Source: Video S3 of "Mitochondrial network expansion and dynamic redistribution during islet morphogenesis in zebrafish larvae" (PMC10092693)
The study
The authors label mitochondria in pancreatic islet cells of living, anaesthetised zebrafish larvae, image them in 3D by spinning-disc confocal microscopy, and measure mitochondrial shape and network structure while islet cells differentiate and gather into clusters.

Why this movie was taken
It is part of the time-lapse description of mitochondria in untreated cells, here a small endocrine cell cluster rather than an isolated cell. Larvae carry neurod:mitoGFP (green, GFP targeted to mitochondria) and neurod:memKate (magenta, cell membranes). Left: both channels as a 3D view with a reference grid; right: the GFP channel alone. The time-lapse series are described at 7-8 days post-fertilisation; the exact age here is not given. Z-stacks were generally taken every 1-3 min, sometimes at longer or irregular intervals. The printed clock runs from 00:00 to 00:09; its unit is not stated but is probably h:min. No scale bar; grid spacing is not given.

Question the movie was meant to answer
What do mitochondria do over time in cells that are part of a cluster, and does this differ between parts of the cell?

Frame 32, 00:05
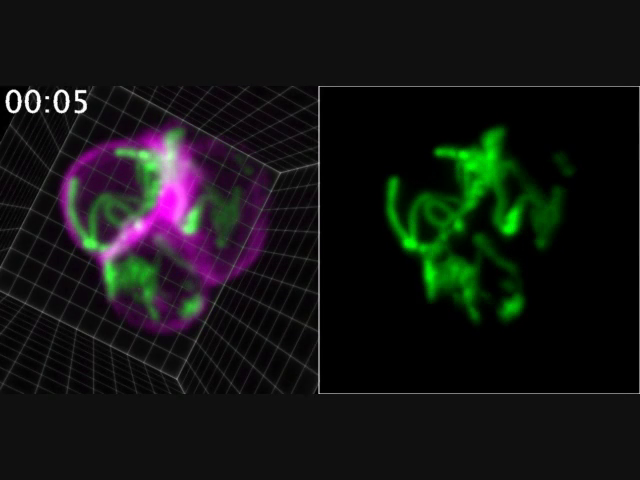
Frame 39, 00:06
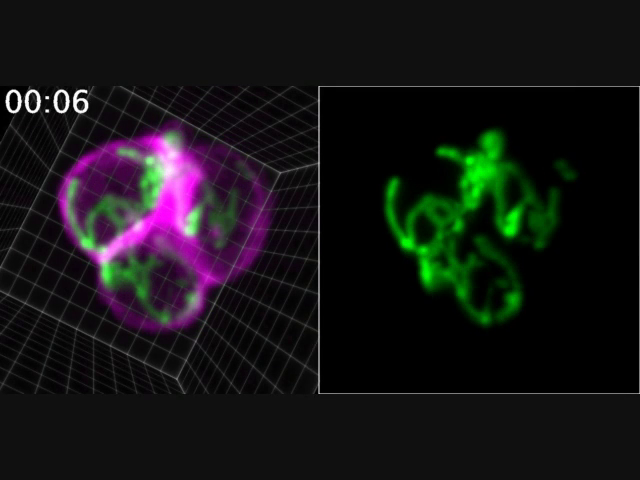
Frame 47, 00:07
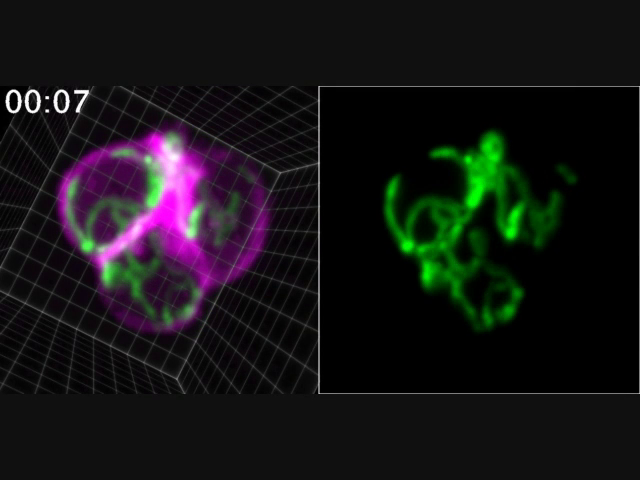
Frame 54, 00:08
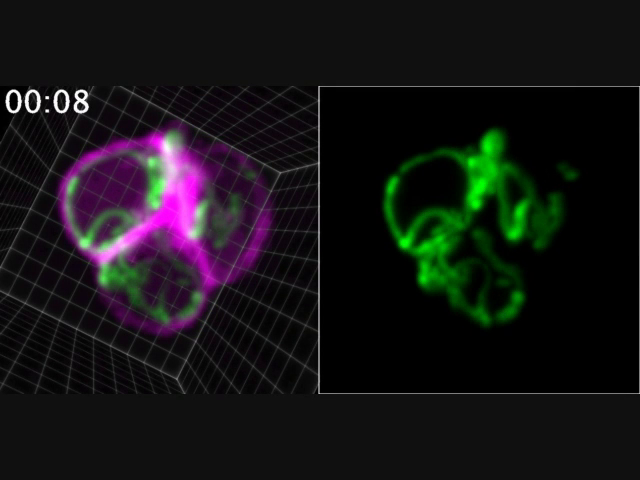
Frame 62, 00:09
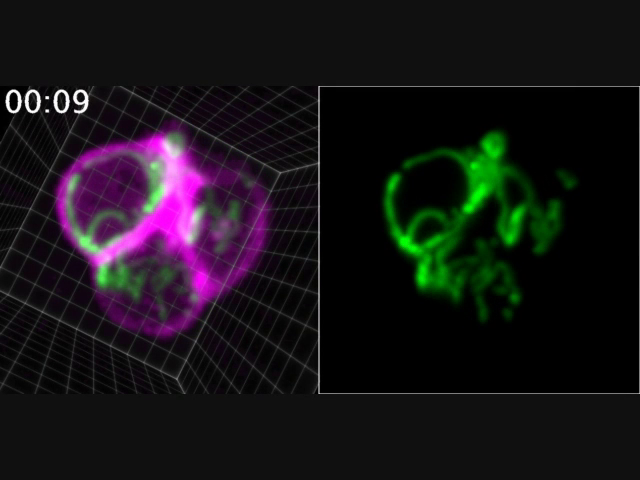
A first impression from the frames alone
A mitochondrial arc extends under the free membrane to meet a stationary tubule tip-to-tip, then a gap reopens. Seen: at 00:07 the rod curves along the free surface. At 00:08 it is a long, thin arc whose end meets or nearly meets the tip of the peripheral tubule, which has held its course since 00:00. At 00:09 a clearer gap separates them. The peripheral tip stays brighter than the arc, and the notes report a dim junction and roughly conserved total mitoGFP as the arc thinned. Known: matrix GFP equalises quickly through a continuous mitochondrion, so the brightness step argues against complete fusion. Inference: one mitochondrion is stretched along a cortical track and docks end-on without stable fusion, or fuses briefly and divides. The approach aims at an existing tip rather than crossing at random, which suggests both use the same track.

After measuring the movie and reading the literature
A mitochondrial thread nearly meets another's tip
In one living zebrafish islet cell, a short mitochondrial rod became a long thin thread under the cell surface within about one minute and ended at or just short of the tip of another mitochondrion, with a clearer dim gap between them one minute later.

The tests that would decide this finding cannot be run on this movie: depth of the two tips, mixing of matrix contents, and a label for the supposed track. It is one event, in one of three visible cells, in one of three movies.

The upper cell has a tubule along its outer edge and, from the start, a short rod pointing towards it from the mass of mitochondria at the cell contact. The movie looks smooth but holds ten stacks, about a minute apart. The extension is real: the tips stay 35-52 pixels apart until 00:07 and are about 5 pixels apart at 00:08. Nothing is displayed between them at 00:05-00:07. The rod's summed signal barely changes (41,721 to 41,409) while its area grows from 594 to 849 pixels. That fits one organelle being stretched, although the display was processed and the sum had fallen by a third between 05 and 06.

The meeting is less secure. A dip separates the ends, 46.7 at 00:08 and 19.7 at 00:09. Two blurred free ends fit with gaps of 5.0 and 8.6 pixels, against an arc width of about 7; jittering the path gives 4.1-6.1 and 7.3-10.8. But at 00:08 a dim bridge fits almost as well, and simulated strong sharpening of a bright-to-dim step produces dips of this size. The authors used unsharp masking as required. At 00:09 a bridge fits worse. So the dip deepens; touch, thin link and near-miss at 00:08 cannot be told apart. Fig. S8 is almost a plain rotation of this view and does not settle depth.

The first reader's brightness argument does not hold: the peripheral tubule itself varies from 113 to 199 along one course, as expected if brightness follows thickness. Aiming along a shared track is untested, and mitochondria confined beneath the membrane of a rounded cell will often line up. Neither other movie repeats the event.

The authors saw the main motion. Blue arrowheads in Fig. S8 follow this rod from 05:00 to 08:00, and the legend says peripheral mitochondria extend and retract. They do not mention the encounter; Figs 4, 5 and S7 show other cells. Fast, kinesin-driven thin tubules and transient fusion are known in cultured cells. What remains is an unremarked detail of a published event. Stacks every few seconds with photoactivated matrix GFP in one tubule would show whether contents mix.

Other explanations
These overlap with each other and with the best reading, so the chances do not add to 100%.
1) Brief touch or fusion, then separation (kiss-and-run), about 15-20%. For: at 00:08 a dim bridge of 20-40 is allowed, and at 00:09 it fits worse. Against: two separate ends explain both times. The brightness step is poor evidence either way: displayed intensity follows thickness below resolution, and the peripheral tubule varies from 113 to 199 along one uninterrupted course.
2) Tips well apart in depth, about 15%. Not testable: Fig. S8 is nearly the same view (63 degree rotation, residuals 7-22 px, affine tilt about 13 degrees from hand-placed landmarks).
3) Still continuous, with the dip made by a very thin segment or by processing, about 15%. For: unsharp masking and bleach correction were applied 'as required', and simulated strong sharpening of a step gives dips like these. Against: the dip moves and deepens from 00:08 to 00:09 while both ends keep similar brightness.
4) Arc already there but outside the rendered planes, under 5%. Displayed brightness is 0 between tips at 05-07 and Fig. S8 shows the stub.

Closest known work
Nearest for this event: PMC10092693 (source, read in large part): marks this extension with arrowheads; does not discuss the tip encounter.
Nearest for the mechanism: PMC7478960 (passages read): thin tubules rapidly extend and retract from mitochondria, driven by KIF5B on microtubules, and their fusion builds the peripheral network. Same: fast thin extension toward another mitochondrion. Differs: cultured cells, super-resolution, motor identified. It cites Wang 2015 (Cell Res) and Huang 2013 (PNAS, kissing and nanotunnelling in heart), neither opened.
PMC3359327 (passages read): fusion followed by fission ('kiss and run') in HeLa and MEF cells. Differs: fusion is identified there, not here.
PMC10052876 (passages read): scores mitochondrial tips around fusion and fission in human fibroblasts.
PMC4801864 (abstract opening only): microtubules are needed for mitochondrial movement, fission and fusion in Dictyostelium.
Left as new: only the unremarked tip encounter in one islet cell in a living larva.

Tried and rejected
Earlier dim arc: displayed value 0 between tips at 05-07. Smooth motion: only 10 real stacks. Direct abutment without a dip: fits poorly, but a dim bridge or sharpening at 00:08 could not be rejected. Fig. S8 as a second view for depth: too close to the movie's view. Radial membrane-to-mitochondrion distances jumped to grid lines and other objects, so not used. The first path trace failed at 00:07 by wandering along other mitochondria; replaced by a fixed path. The first script failed on an import.

